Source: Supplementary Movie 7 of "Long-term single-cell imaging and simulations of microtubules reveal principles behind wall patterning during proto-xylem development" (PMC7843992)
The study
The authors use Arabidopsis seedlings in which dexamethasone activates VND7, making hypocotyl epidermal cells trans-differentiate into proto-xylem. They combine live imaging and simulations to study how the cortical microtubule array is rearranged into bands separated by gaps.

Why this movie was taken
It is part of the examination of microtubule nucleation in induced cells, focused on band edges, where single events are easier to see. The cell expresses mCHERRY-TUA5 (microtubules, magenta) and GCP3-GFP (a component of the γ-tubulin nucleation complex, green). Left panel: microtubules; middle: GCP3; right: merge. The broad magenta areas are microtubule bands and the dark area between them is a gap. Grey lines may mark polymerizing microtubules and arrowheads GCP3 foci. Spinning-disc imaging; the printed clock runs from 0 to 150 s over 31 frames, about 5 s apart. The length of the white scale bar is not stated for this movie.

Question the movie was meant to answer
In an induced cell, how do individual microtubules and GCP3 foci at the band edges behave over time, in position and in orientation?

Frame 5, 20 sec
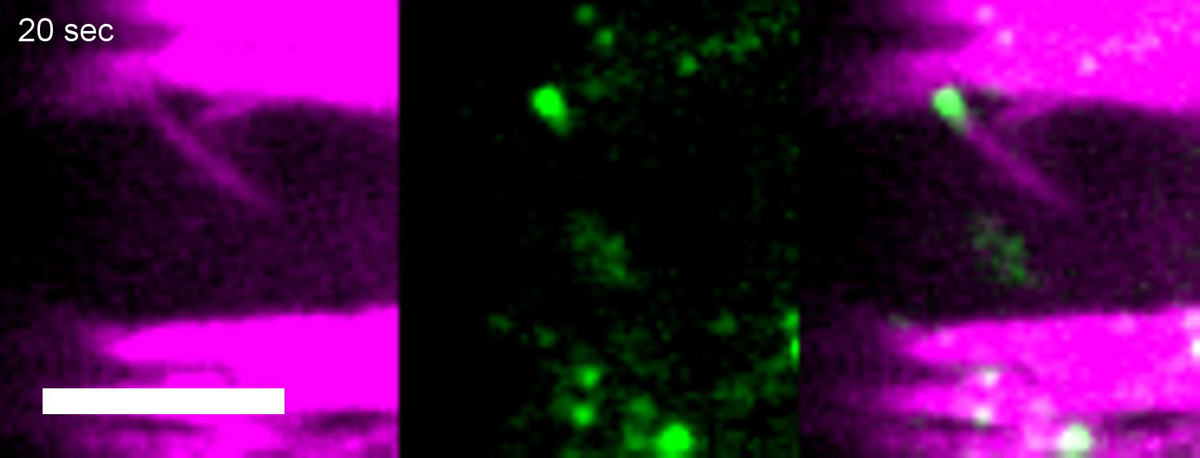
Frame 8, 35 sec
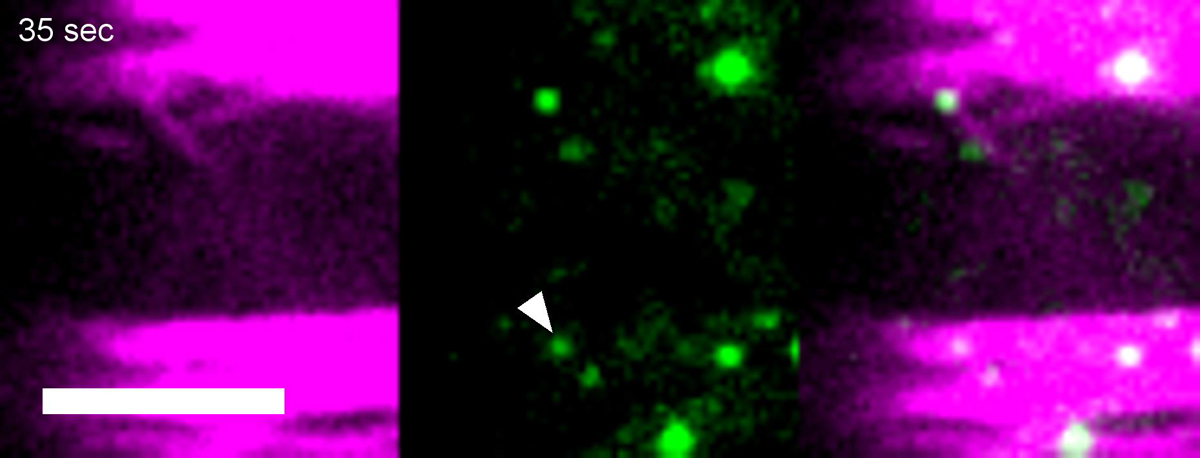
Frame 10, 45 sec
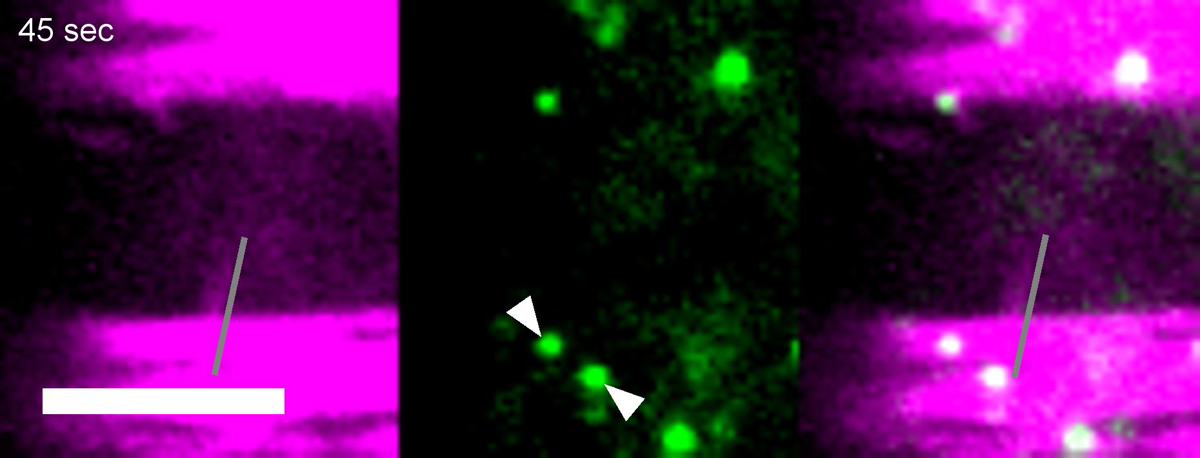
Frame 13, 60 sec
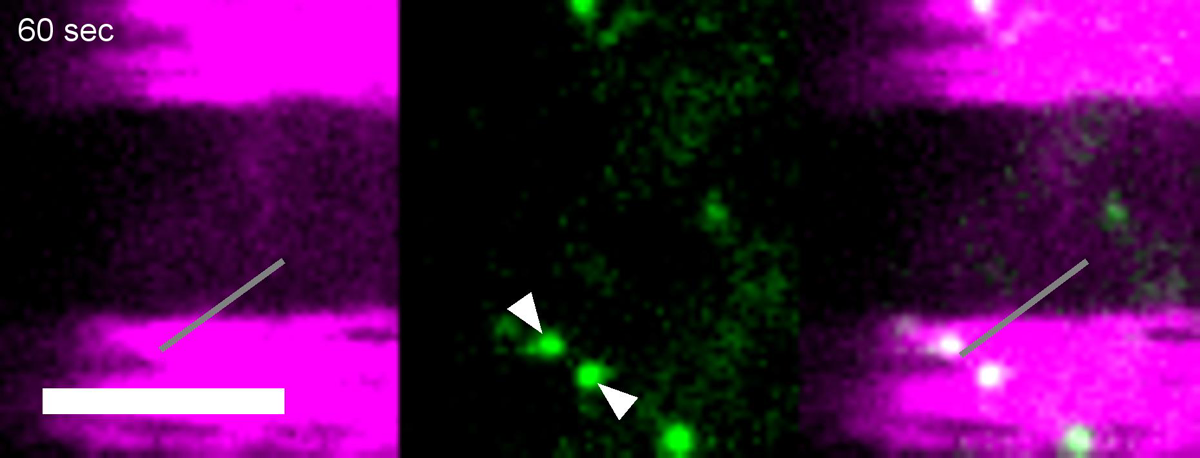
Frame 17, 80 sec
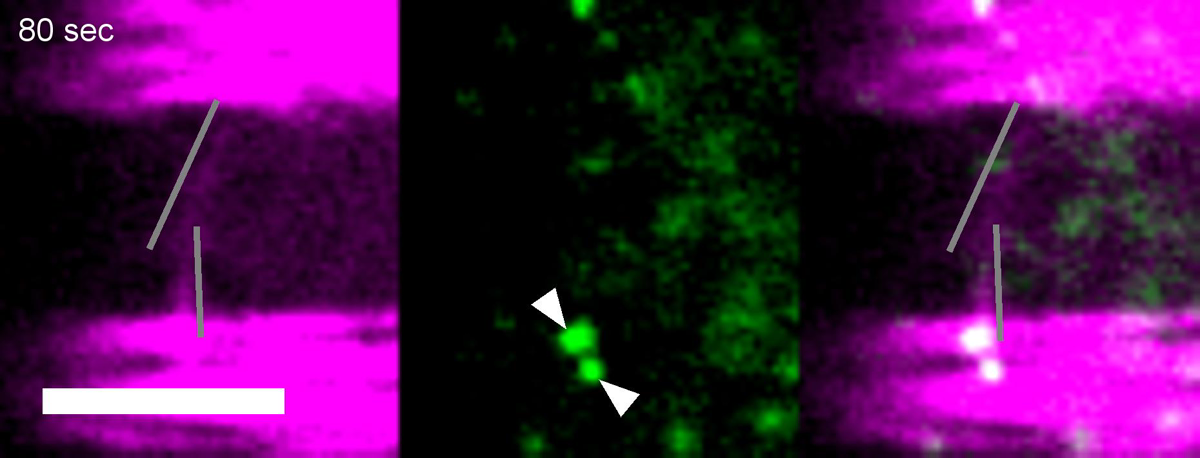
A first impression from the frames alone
Probable founder complex sits weakly at its site for about 40 s before brightening as the lower microtubule appears. Frames: the arrowhead first marks this focus at 45 s, but a weaker focus is visible at almost exactly the same place in the frames from 5 s through 40 s. It brightens sharply between 40 and 45 s, as the lower microtubule becomes clearest in the gap, and lasts to 110 s. The guide line already appears at 40 s, so brightening accompanies or slightly follows the polymer. Inference: a docked, inactive or incomplete complex may mature or recruit more GCP3 when it nucleates, or a second complex may join an occupied site. The notes treated the focus only from its brightening. Repeated replacement by different complexes at one site is also possible.

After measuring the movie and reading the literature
Faint nucleation spot waits, then suddenly brightens
In one event, a spot of the protein that starts new microtubules sits faintly at one place for about 40 seconds and then brightens 2.6-fold just as a microtubule appears; whether one spot matured or a second one landed beside it cannot be settled from this movie.

The decisive tests, counting GFP steps in raw data and aligning many nucleation events, cannot be run here. This is one focus in one movie.

New plant microtubules start from γ-tubulin complexes, seen as GCP3-GFP spots, that land on existing microtubules. The first reader noticed that one of two spots marked by the authors was already there, unmarked and faint, for about 40 s before it brightened.

That is correct. The site is empty at 0 s, and a spot is fitted in every frame from 5 to 110 s, within about 2 px of one place until 35 s. Its flux rises 2.6-fold between 40 and 45 s while two other foci do not rise; the arrowhead-free merge panel agrees. Microtubule signal above the band edge rises at 40 s and is highest at 45-50 s, so polymer slightly leads or matches the jump, as the reader said.

What the jump means is open. The faint phase is not level: it climbs to 107 at 25 s and falls to 51 at 35 s. The spot then shifts about 80 nm at 40 s, more than steady foci wander, is elongated at 50-55 s, and dims to 119-131 by 65-70 s. A second complex briefly beside the first would explain this, and at 55 s a two-spot fit places one spot at the old position and one 16 px away. But measured against me, a single elongated spot fits as well at 45 and 50 s and almost as well later, and a control focus was nearly as elongated in one frame. I hold the two-complex reading at 40%, with maturation of one complex, replacement, and motion as live rivals. Which complex made the microtubule is hidden in the saturated band.

The pattern is not general. The late jump is seen in 1 of 5 marked foci in Movies 6-9. In 3 of 3 other movies the marked focus ramps up within 5-10 s of first appearing. In Movie 7, two foci without an annotated daughter show similar rises. So brightening cannot be taken as a sign of nucleation.

Waiting before nucleation is already measured: an average GCP3 dwell of 60 s in the source paper, with wide spread in Fig. 3i, and 20.6 ± 16.9 s in PMC8211667. Neither, in the passages read, reports brightness against daughter emergence. What is left as new is a single event with a late brightness step at an occupied site, worth testing only in unclipped data. I score it low.

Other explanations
(1) One docked complex gains GCP3 as it nucleates: 25%. For: jump within one frame of the polymer; elongated single spot fits well. Against: shift, fall after 55 s, earlier rise and fall; in the other 3 movies brightening came at arrival and was not a late step (0 of 3); similar rises at 2 foci with no annotated daughter (75, 132, 229 at 90-100 s; 86, 169, 209 at 95-105 s), though hidden daughters cannot be excluded.
(2) Successive different complexes at one site: 20%. For: dip to 51 at 35 s and shift at 40 s. Against: no dark frame, but 5 s sampling could miss one.
(3) Axial or in-plane motion of the parent bundle, or diffuse background passing: 13%. For: wandering brightness, drifting haze, motion blur could elongate. Against: two other foci steady over 40-45 s.
(4) Noise, exposure change or repeated frames: 2% or less.

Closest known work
PMC7843992 (source, opened): same cells; GCP3 dwell before nucleation averaging 60 s. Differs: no brightness over time. 
PMC8211667 (opened, passages; nearest independent paper): Arabidopsis MZT1-GFP particles nucleate 20.6 ± 16.9 s after appearing on the lattice (n=235); non-nucleating ones stay 14.0 ± 20.7 s; Msd1-Wdr8 follows γTuRC by 13.7 s. Same: dock first, nucleate later. Differs: another subunit and cell context; no late gain of γTuRC signal in the passages read. 
PMC6519983 (opened, passages): Xenopus branching by sequential steps, TPX2 first and then augmin/γ-TuRC; argues against localization followed by rate-limiting γ-TuRC activation there. Same: sequential steps. Differs: system and waiting factor. 
PMC11811878 (opened, passages): protoxylem simulation; no focus intensities. 
PMC3212562 (abstract only): GCP2/GCP3 foci at cell edges. 
Left as new: one event with a late brightness step at an occupied site.

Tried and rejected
Exposure or focus change at 45 s (two other foci do not rise). Repeated frames. Noise. Upper focus as origin of the 40-55 s polymer (extrapolation misses by nearly 60 px). First gap-strip measure, contaminated by the drawn line, redone with the line masked. First two-spot fit compared only with a circular spot and lay beside the arrowhead; redone in the merge panel against an elliptical spot and bright control foci, which weakened the two-complex reading, so I lowered it from 55% to 40%. GFP step counting not possible because the bright phase is clipped.

